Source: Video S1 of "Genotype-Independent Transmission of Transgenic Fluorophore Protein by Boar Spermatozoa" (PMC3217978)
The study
The authors work with boars (Sus scrofa) made transgenic with a Sleeping Beauty transposon. They examine whether the reporter protein Venus is present in mature sperm, where it comes from, and whether it affects sperm quality and fertility.

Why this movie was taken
It is part of the basic description of the transgenic sperm. It shows freshly isolated sperm from founder boar #505, which carries three single copies of a Venus gene driven by the CAGGS promoter, active in most cell types. Venus is a yellow-shifted variant of the green fluorescent protein EGFP. There is one field of view, shown first under brightfield (orange-brown in the frames), then under specific excitation of Venus (green; for fluorescence microscopy the methods give excitation 460-490 nm, emission 515-550 nm). The caption says there is an air bubble in the lower half of the window. No wild-type sperm are mentioned for this movie. Frame interval, playback speed and scale are not given.

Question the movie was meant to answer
Is Venus signal detectable in live sperm of this boar, and if so, in which cells and which parts of them?

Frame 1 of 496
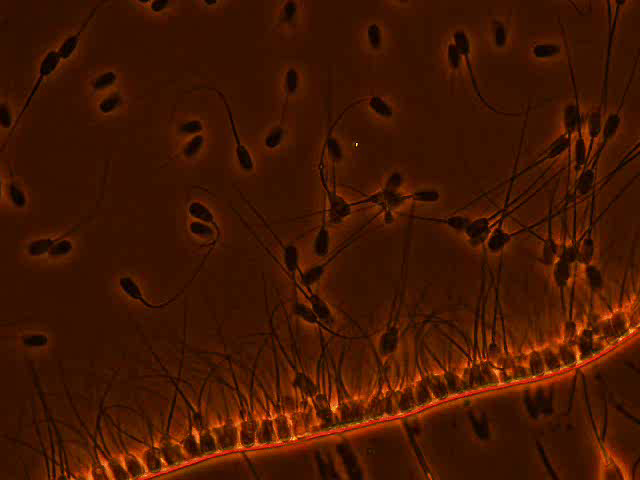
These are mature boar sperm, each a cell reduced to a flat, paddle-shaped head holding the condensed haploid nucleus and acrosome, a mitochondria-packed midpiece, and a long flagellum that drives swimming. Sperm chromatin is almost transcriptionally silent, so any Venus here was probably made earlier, in diploid precursors or spermatids, or acquired from surrounding tissue or fluids. Meiosis distributes the three transgene copies unequally: if they are unlinked, about one sperm in eight inherits none. Developing germ cells, however, are known to share mRNA and protein through cytoplasmic bridges, so sperm lacking the gene could still carry Venus. The experiment asks which cells fluoresce, and where.

This brightfield frame gives the cell inventory but says nothing yet about Venus. Many sperm lie singly or in pairs, while others have clumped by their heads with flagella splayed outward, resembling head-to-head agglutination, which is common in boar semen. Along the air bubble's edge, heads pack side by side against the boundary and flagella trail into the fluid; probably they swam there and were held by the interface. Curved flagella are compatible with beating, and tails missing from some heads may be blurred by motion or out of focus, but a single frame cannot establish motility.

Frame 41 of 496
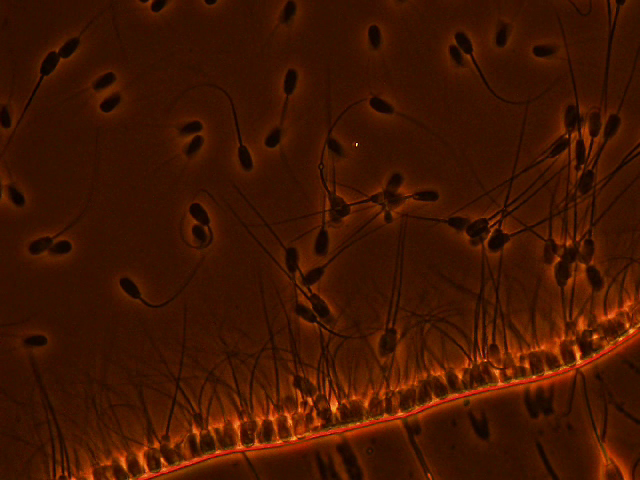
The sperm are alive: their flagella are beating, which the first frame could not establish. Very few cells travel, though. Heads in open fluid keep their places while several rock or pivot. One single sperm swings its head to one side and back as its tail passes through different curves, and in a close pair a flagellum curls tightly around its neighbour's head. This suggests that many heads are stuck to the glass, so axonemal dyneins, burning ATP, still bend the tail but the thrust only wags the cell.

Along the bubble, heads stay packed while the fringe of tails rearranges from frame to frame, so these cells keep driving against an interface that holds them. Not every flagellum is active: one lone sperm keeps nearly the same hooked tail, and many straight tails in the head-to-head clumps barely shift, perhaps because those cells are immotile or mechanically constrained. Without a time scale, beat frequency cannot be read, and Venus remains untested in brightfield.

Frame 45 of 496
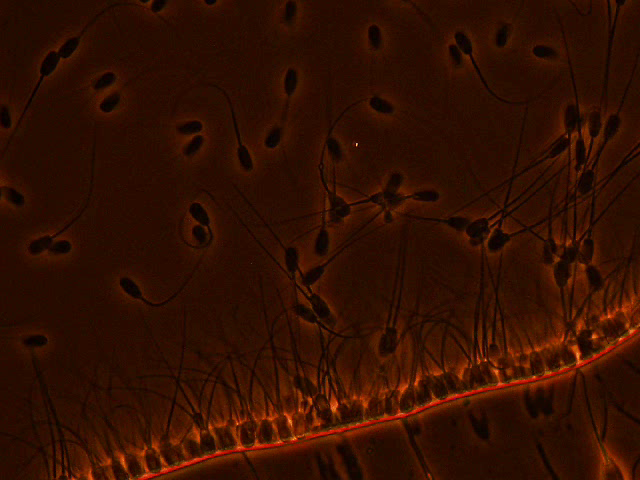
The tethered sperm are still beating without progressing. In one attached pair, the second cell's tail goes from a faint, straight trace to a sweeping arc, while another sperm in open fluid turns its head slightly upright without leaving its place. Along the bubble the heads stay packed in line as the tails behind them take new curves. This supports the earlier reading: axonemal dyneins bend the flagella, but adhesion or the interface blocks the thrust.

The tail looped around its neighbour's head keeps its coil, but the enclosed head turns a little further, so that pair is not inert; either cell's flagellum could be twisting it. The lone hooked tail, whose far end reaches the coil, keeps its shape, as do the straight tails of the clumps. The hooked flagellum may be caught at its tip, and the straight ones may be stiff, trapped or inactive.

All the movement appears in a single step after near-identical frames, so the movie samples the beat too coarsely to show bend propagation. The whole field darkens evenly, cells and background alike, which points to a lighting or display change rather than a sperm response. No Venus signal is readable yet.

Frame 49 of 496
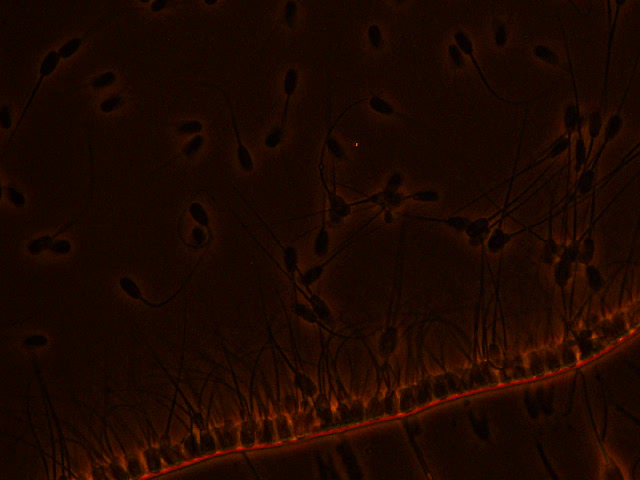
The sperm keep beating while held in place, with no sign yet of a change in their behaviour. Several heads in open fluid pivot around fixed positions: in one close pair, the lower cell swings nearer to horizontal, while a lone sperm tilts its head away from horizontal. In the attached pair whose second tail had swept into an arc, that arc is no longer traceable, consistent with the flagellum moving on or leaving focus. Along the bubble, the heads remain in line as part of the tail fringe shifts. Dynein-driven bending thus continues without net travel, fitting attachment to the glass or retention at the interface.

The hooked tail and most straight tails in the clumps again hold their shapes, strengthening the case that these are inactive or constrained.

The light drops further across cells and fluid together, probably because brightfield is being dimmed for the switch to fluorescence. Heads still appear dark, so Venus remains untested.

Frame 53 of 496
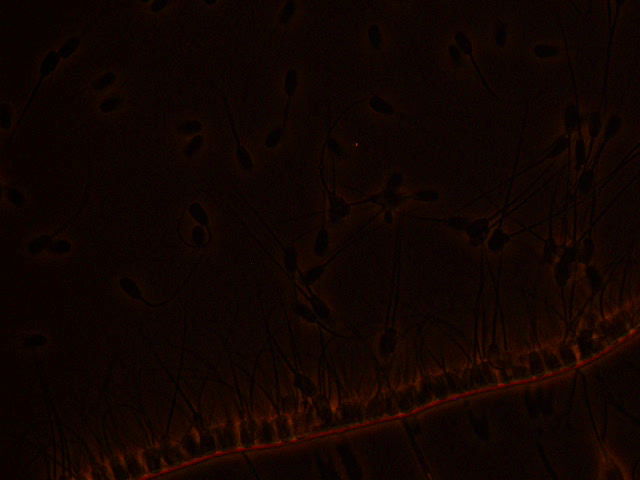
The sperm go on beating in place, and the dimming light has not visibly altered what they do. One lone head in open fluid pivots back toward horizontal and another tips away from upright, both without leaving their spots, as expected if the head is stuck while the axoneme still bends the tail. The lone sperm that had carried an arched tail now shows a nearly straight one. Near the bubble, curved tails are rearranged beneath the rightmost clump while the packed heads stay aligned. Just above that row, a head with straight tails rising from it is sharply outlined again after looking faint in the last sample; having been clear before, it probably rocked briefly, or the focus flickered, rather than moving into view.

The looped tail, the hooked tail and most clump tails keep their shapes, so the split between beating and stiff or trapped flagella persists.

Even when the frame is brightened, heads remain darker than the fluid around them. They are still seen by absorbed or refracted light, so this says nothing for or against Venus.

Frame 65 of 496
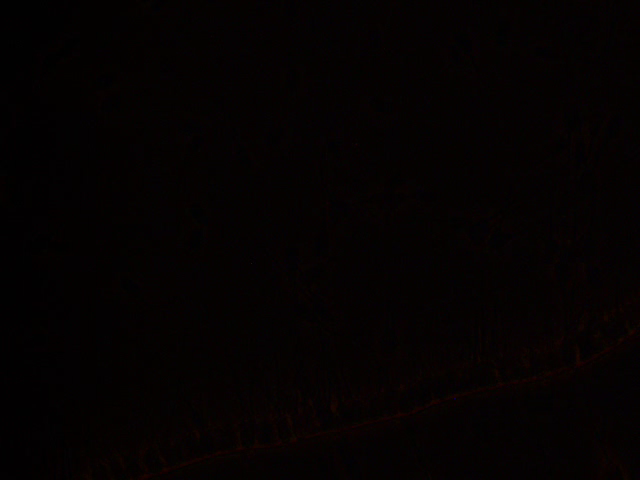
The sperm keep their places as the brightfield fades almost to nothing, and the last readable movement still fits beating by tethered cells. Early in the interval, a lone head in open fluid pivots away from horizontal, the long tail arching between two heads above the central clumps is no longer traceable in that curve, and tails along the bubble take new arcs. After that, fine flagella sink into noise, so their disappearance says nothing about whether dynein-driven bending has slowed or stopped. The coarser arrangement persists: clumps stay joined and heads remain lined up at the interface, consistent with adhesion rather than brief contact.

Even strongly brightened, the heads are darker than the surrounding fluid. The glow between the packed heads follows the bubble's edge and fades along with the lamp, so it is refracted light rather than Venus accumulating there. Venus cannot be judged until its excitation is on.

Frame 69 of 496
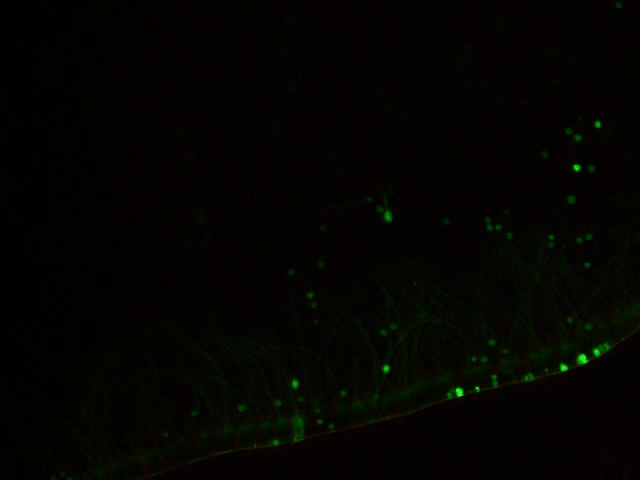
Some sperm along the bubble carry a signal that fits Venus, now that its excitation is on. The abrupt switch shows protein already present, not expression starting. Flagella at the interface glow as fine, curved filaments, so the signal extends far down their tails. A diffuse band follows the packed row and probably combines heads with proximal tails, but it is too blurred to assign to one part.

The brightest objects are small, round bodies about a quarter as long as a sperm head, several in the clumps and others against the bubble edge. In the clumps most lie where a head met its straight tail in brightfield, not over the head itself. They are probably proximal cytoplasmic droplets, remnants of spermatid cytoplasm that would be rich in soluble Venus, although brightfield showed no obvious swelling there; a compact deposit in the neck is an alternative, and loose debris is unlikely to line up so regularly.

Most heads and tails in open fluid are barely visible. Uneven illumination or focus could explain this as readily as unequal Venus content, so it cannot identify sperm lacking the gene. Without wild-type sperm, autofluorescence, for instance from midpiece flavins, remains possible for the faint signal.

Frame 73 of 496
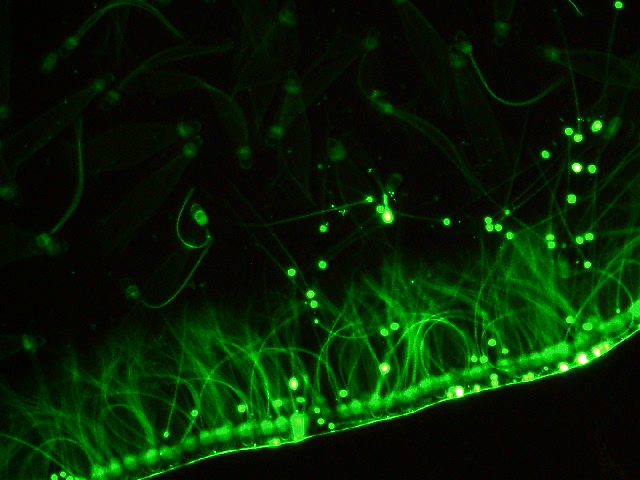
Venus-channel signal now appears in sperm throughout the open fluid, with both heads and flagella glowing. The whole field brightened together in one step, so this is imaging or a fade-in, not new synthesis.

In most open-fluid heads the brightest part lies toward the tail, while the front is a dim outline. Along the bubble this makes a row of bright spots set back from the interface. The postacrosomal region and neck probably hold more soluble protein than the tightly packed nucleus and acrosome leave room for in front; rabbit sperm with the same transgene also concentrate Venus in the postacrosomal sheath, midpiece and tail (PMC4858258).

Many tails blur into faint fans spreading from nearly fixed heads, apparently the beat envelope captured during a longer exposure. This strengthens the case for tethered, live cells; crisp tails are slower or still.

Not every sperm follows this pattern. Several clumped heads are hardly brighter than the fluid, although a bright body sits at the neck and the straight tail is only faint. The head last seen inside the coiled tail shows no signal of its own, unless it has moved away. One motionless cell of an attached pair glows evenly over the head but not along its straight tail. These cells may be membrane-damaged and leaky, or Venus-poor from the start; autofluorescence could supply an even head glow and remains uncontrolled.

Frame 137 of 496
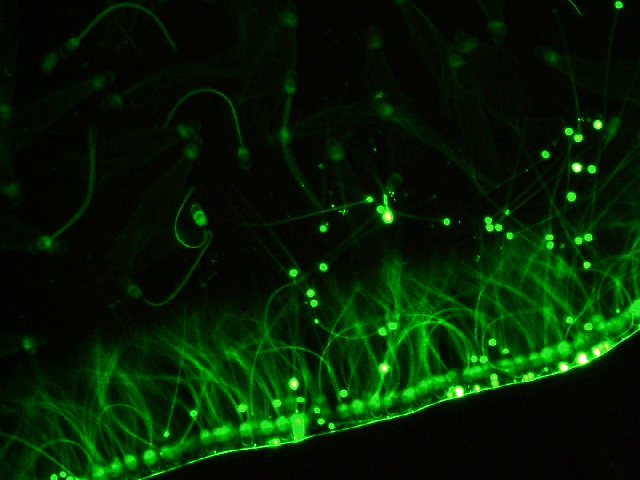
The tethered sperm keep beating, but some flagella slow or pause, and this reveals Venus-channel signal along them. One lone sperm's tail first whips through blurred and flatter positions, then from about frame 98 settles into a crisp arch whose tip only curls slowly inward. A tail running from open fluid toward the clumps goes from a blurred fan to a crisp, nearly straight line. One cell of a close pair dissolves from a clear curve into a faint loop as its head swings aside, regains the curve, and dissolves again. A dim fan therefore reflects motion spreading the light, not less Venus. Whether dynein activity fell or the tails touched the glass cannot be told.

Along the bubble, arcs keep changing, and the row of bright spots alternately merges and separates, so the heads are probably rocking while staying lodged. The looped and hooked tails remain fixed.

The round bodies barely shift, which supports tethering. The brighter rim many of them show appears where they are near the display maximum and was absent in the dimmer frames, so it is poor evidence for membranes. The tail fringe dims by about 7%, perhaps the start of photobleaching; autofluorescence is still uncontrolled.

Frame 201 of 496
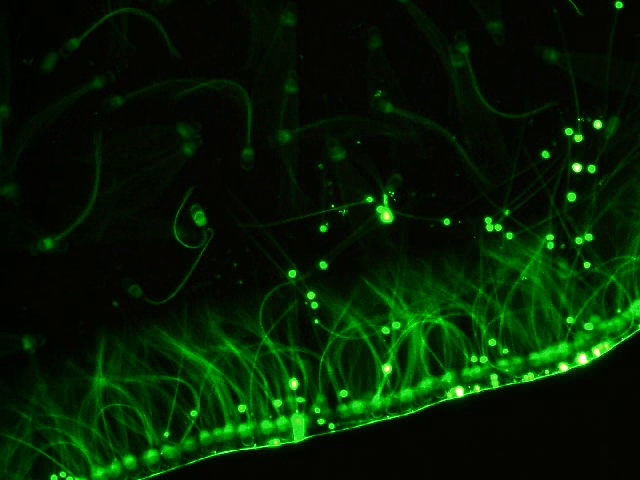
The tethered sperm keep bending their flagella at very different tempos, so dynein output, drag or surface contact probably varies from cell to cell. The arched tail curls slightly further, then lifts slowly, and near frame 193 blurs within a single sample as its head pivots; it is then left in a flatter curve. That flagellum was not arrested: it holds and creeps for long stretches and then strokes quickly. A cell in the upper open fluid shows the same crisp sweeping curve, loses it, then regains it, as expected if a cyclic beat dwells near one end of its stroke or is sampled there.

At the bubble, the tails keep forming new bundles and arcs over heads that stay lodged. The round bodies in the clumps hardly move, nor do the looped and hooked tails. If the bodies are retained cytoplasmic droplets, their carriers may be immature or immotile sperm.

Venus-channel signal stays in the same heads, tails and round bodies, but the tail fringe is now about 12% dimmer than early in the bright phase. A gradual fall shared by many cells suggests photobleaching. The round bodies look unchanged, but they are near the display maximum, which would hide a loss.

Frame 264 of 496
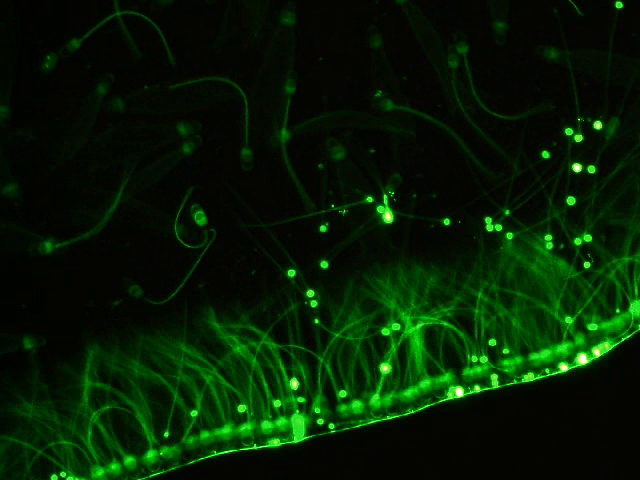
The sperm keep beating against their attachments, and the slow flagellum in the upper open fluid now completes a full slow-then-fast cycle. Its arch opens gradually until the tip reaches the tail of the cell beside it, around frames 240-252; then the whole tail blurs in one sample near frame 256 and drops back to a lower curve. The slow opening is thus one phase of a beat, not loss of tone. Drag or brief sticking to the glass, released suddenly, could produce it, as could uneven dynein activity.

In the attached pair near the droplet-rich clump, the second cell's tail emerges as a crisp curve, while its neighbour's tail blurs briefly and returns. A lower cell's steep tail relaxes into a flatter sweep from an almost fixed head. These tails were not newly labelled; they slowed or came into focus.

Along the bubble, some neighbouring tails repeatedly gather into a dense sheaf, loosen and gather again, beside one arch that barely changes. Crowded sperm in other work synchronise through fluid forces, so coupling is possible, but overlap of independent beats sampled coarsely would look similar.

The round bodies keep their places with at most small shifts. Fringe signal continues its slow decline, to about 16% below the early bright phase.

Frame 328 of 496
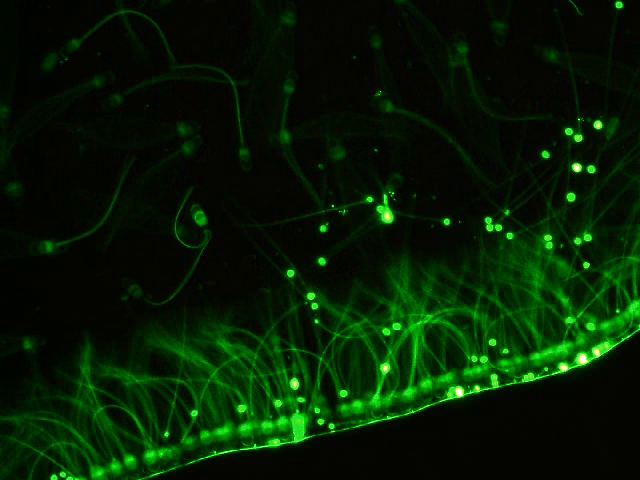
The sperm continue to beat against anchored heads, and the difference in tempo is now clear between neighbours. The slow, arched flagellum in the upper open fluid repeats its gradual unbending: its far part rises until it again meets or overlaps the tail tip of the cell beside it, while its head barely shifts. The recurrence after a quick return argues for a slow cycle rather than a single drift. Just below, a cell that had shown mostly blur has a traceable curved tail in several samples. One tail of the pair near the droplet-rich clump loses its crisp outline more than once, its head swinging aside as it does, again as expected of motion rather than Venus loss.

At the bubble, the sheaf loosens and regathers while its heads stay lodged. The recurrence fits cyclic beating, though sampling is too coarse to show synchrony.

Venus-channel signal stays concentrated toward the tail end of several heads, supporting the earlier localisation. Tails and many heads are gradually dimmer, the fringe by about 18% since the early bright phase, in still as well as moving cells, so mild photobleaching is the likeliest cause. The bright round bodies change little, but near the display maximum they would hide a small loss.

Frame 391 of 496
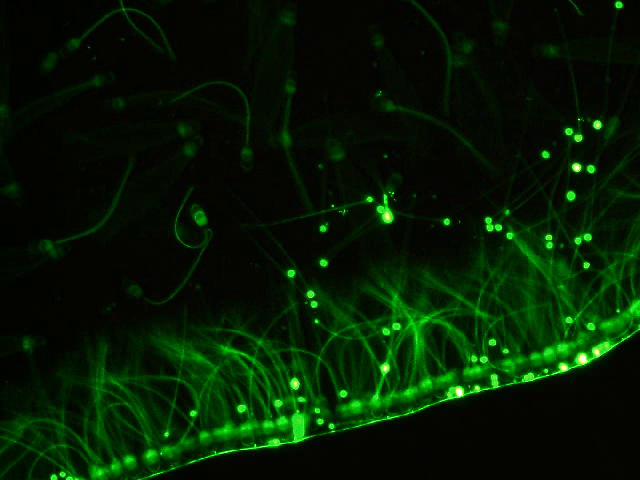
The slow, arched flagellum in the upper open fluid reverses again, repeating its cycle of long unbending and quick return. Its raised far part stays near the neighbouring tail tip until about frame 343, then the tail blurs and drops back within two samples into a rounded arch that is held, while the head barely moves. The rise had taken roughly 80 frames, so the return is far faster, which suggests dynein-driven bending against uneven drag or transient contact with the glass.

Below the top edge, one tail's crisp curve repeatedly fades and reappears, supporting cyclic beating over permanent arrest. At the bubble, tails toward the right gather into a diagonal sheaf above lodged heads, loosen and gather again; fluid coupling could align them, but chance overlap remains possible.

The looped and hooked tails and round bodies keep their places. Venus-channel signal persists in heads, flagella and round bodies, but the fringe is about a quarter dimmer than early in the bright phase. Because motionless cells dim too, photobleaching explains this better than rolling, and nothing shows protein leaving the cells.

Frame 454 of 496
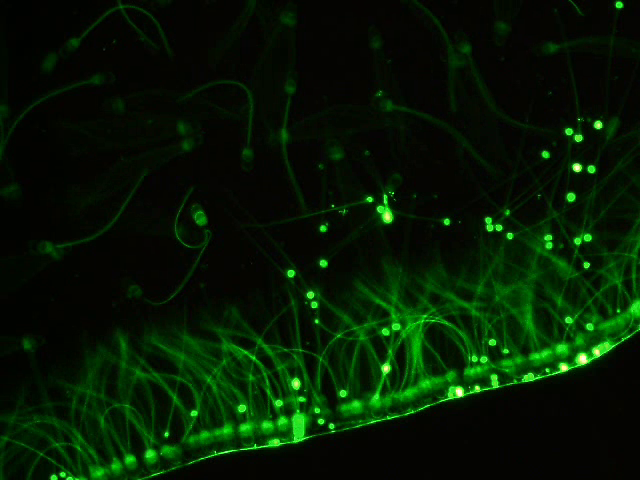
The tethered sperm are still beating late in the recording, and slower phases again reveal Venus-channel signal along flagella that at other moments are mostly blur. A cell near the upper edge of the open fluid alternates between a long tail curving toward the droplet-rich clump and faint loops made as its head swings aside, most clearly near frames 407-411 and 435. Another, on the far side of the open fluid, goes from a faint fan to a crisp arc. A third tail sharpens briefly beside the slow arched one, then fades. Dim tails are thus a poor guide to Venus-negative sperm.

The slow flagellum keeps its arch after its quick return, curling its tip further in around frames 415-419 and easing out again, which fits a beat with long dwell phases.

At the bubble, the diagonal sheaf regathers until about frame 403, then its tails spread into separate arcs, so that alignment was transient and no stable coupling is shown. Nearby, several tails nest along one lasting arch, perhaps through crowding. Heads stay lodged, and the round bodies and looped and hooked tails stay put, while heads and flagella go on dimming slowly, as expected of photobleaching.

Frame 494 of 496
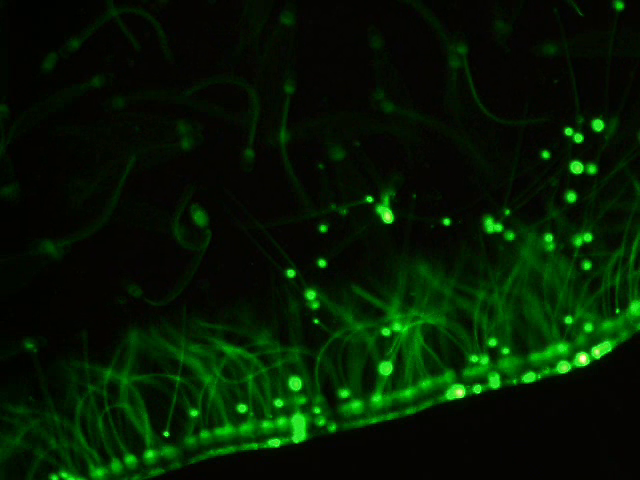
The tethered sperm keep beating to the end, and the slow arched flagellum strokes once more: near frame 478 it loses its arch, swings out almost straight as a blur, flattens, then curves over again from a nearly fixed head. At the bubble, tails go on rearranging while the nested arch and lodged heads persist, so crowding constrains cells unequally.

At the very end the focus shifts, so the swollen round bodies and fading tails do not show osmotic swelling or Venus loss. The rims of many bodies blur away, so those rims need not reflect membranes. One small body on a tail stays sharp as others swell, so the bodies lie at different depths; the bodies at head-tail junctions remain the better case for cytoplasmic droplets.

Before that shift, flagellar signal had fallen by nearly 30% over the bright phase, gradually and in still cells too, which fits photobleaching. Signal is nevertheless detectable in live sperm, in heads (strongest toward the tail), flagella and round bodies. Every beating sperm that can be traced carries it, which fits protein sharing between developing germ cells, while some clumped or motionless cells have heads or tails near background. External uptake and autofluorescence are not excluded.

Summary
Boar sperm drive their flagella with dynein motors along the axoneme, but most here are anchored by the head, so beating wags them instead of moving them. In brightfield (frames 1-65), free sperm pivot in place, sperm along the air bubble press their heads into a packed row with tails trailing into the fluid, and others sit in head-joined clumps with straight, nearly still tails. The fading light reflects the switch of illumination, not a sperm response.

From frames 69-73, Venus excitation reveals protein already present in heads, flagella and compact round bodies. Through frame 494, flagella alternate between blurred fans and crisp curves as they move, slow or change focus. One tail repeatedly holds or slowly changes its curve and then strokes quickly, near frames 193, 256, 347 and 478, so it was beating with long, unequal pauses. Tail sheaves at the bubble gather and disperse. Signal persists in the same places, but the tail fringe dims gradually by nearly 30% between frames 80 and 480, and still cells dim too, most likely through photobleaching. The final blur is a focus shift. No time scale is given, so beat rates are unknown.

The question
The movie answers partly. Live, beating sperm carry Venus-channel signal, clearest in frames 73, 137 and 328: in heads, strongest toward the tail and dim toward the acrosome, and along flagella. Round bodies are brightest. Rabbit sperm with the same transgene show a similar pattern, in the postacrosomal sheath, midpiece and tail (PMC4858258).

Every beating sperm that could be traced has signal, but several clumped heads are close to background despite a bright body at the neck, and one attached, motionless cell glows in the head but not along its tail. These may be damaged, Venus-poor, or overshadowed by bright neighbours. The same group later reported sperm of both founder boars as uniformly Venus-positive, and showed wild-type sperm alongside transgenic sperm by flow cytometry (PMC3899982). That supports true Venus signal and sharing between germ cells, but this movie alone, without wild-type sperm or genotypes, cannot exclude autofluorescence, prove that every sperm is positive, or identify the protein's source.

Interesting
1. Most round bodies in the clumps lie exactly where a head meets its straight tail (frames 41, 69, 73) and are about a quarter of a head long. They are probably proximal cytoplasmic droplets on immature sperm. Sure of the position, moderately sure of the identity, because brightfield shows no obvious swelling there. Test with electron microscopy and by comparing epididymal regions.

2. Those clumped cells have dim heads and tails, whereas beating sperm glow in both. Damaged membranes may have leaked soluble Venus while droplets kept theirs; low inherited content is an alternative. Low confidence: in other boars, sperm with proximal droplets were no less viable than normal sperm (PMC9759538), so a droplet alone does not imply damage. Test with propidium iodide alongside Venus, then genotype sorted bright and dim sperm; deliberate permeabilisation would show whether head signal is soluble.

3. Sperm at the bubble stay lodged head-first while their tails beat (frames 1-494), perhaps because thrust pins them there or surface tension and adhesion hold them. Fairly sure of the retention, unsure of its cause. Test by comparing motile with immobilised sperm at fresh bubbles and inert walls, using high-speed imaging that could also reveal any beat synchrony.

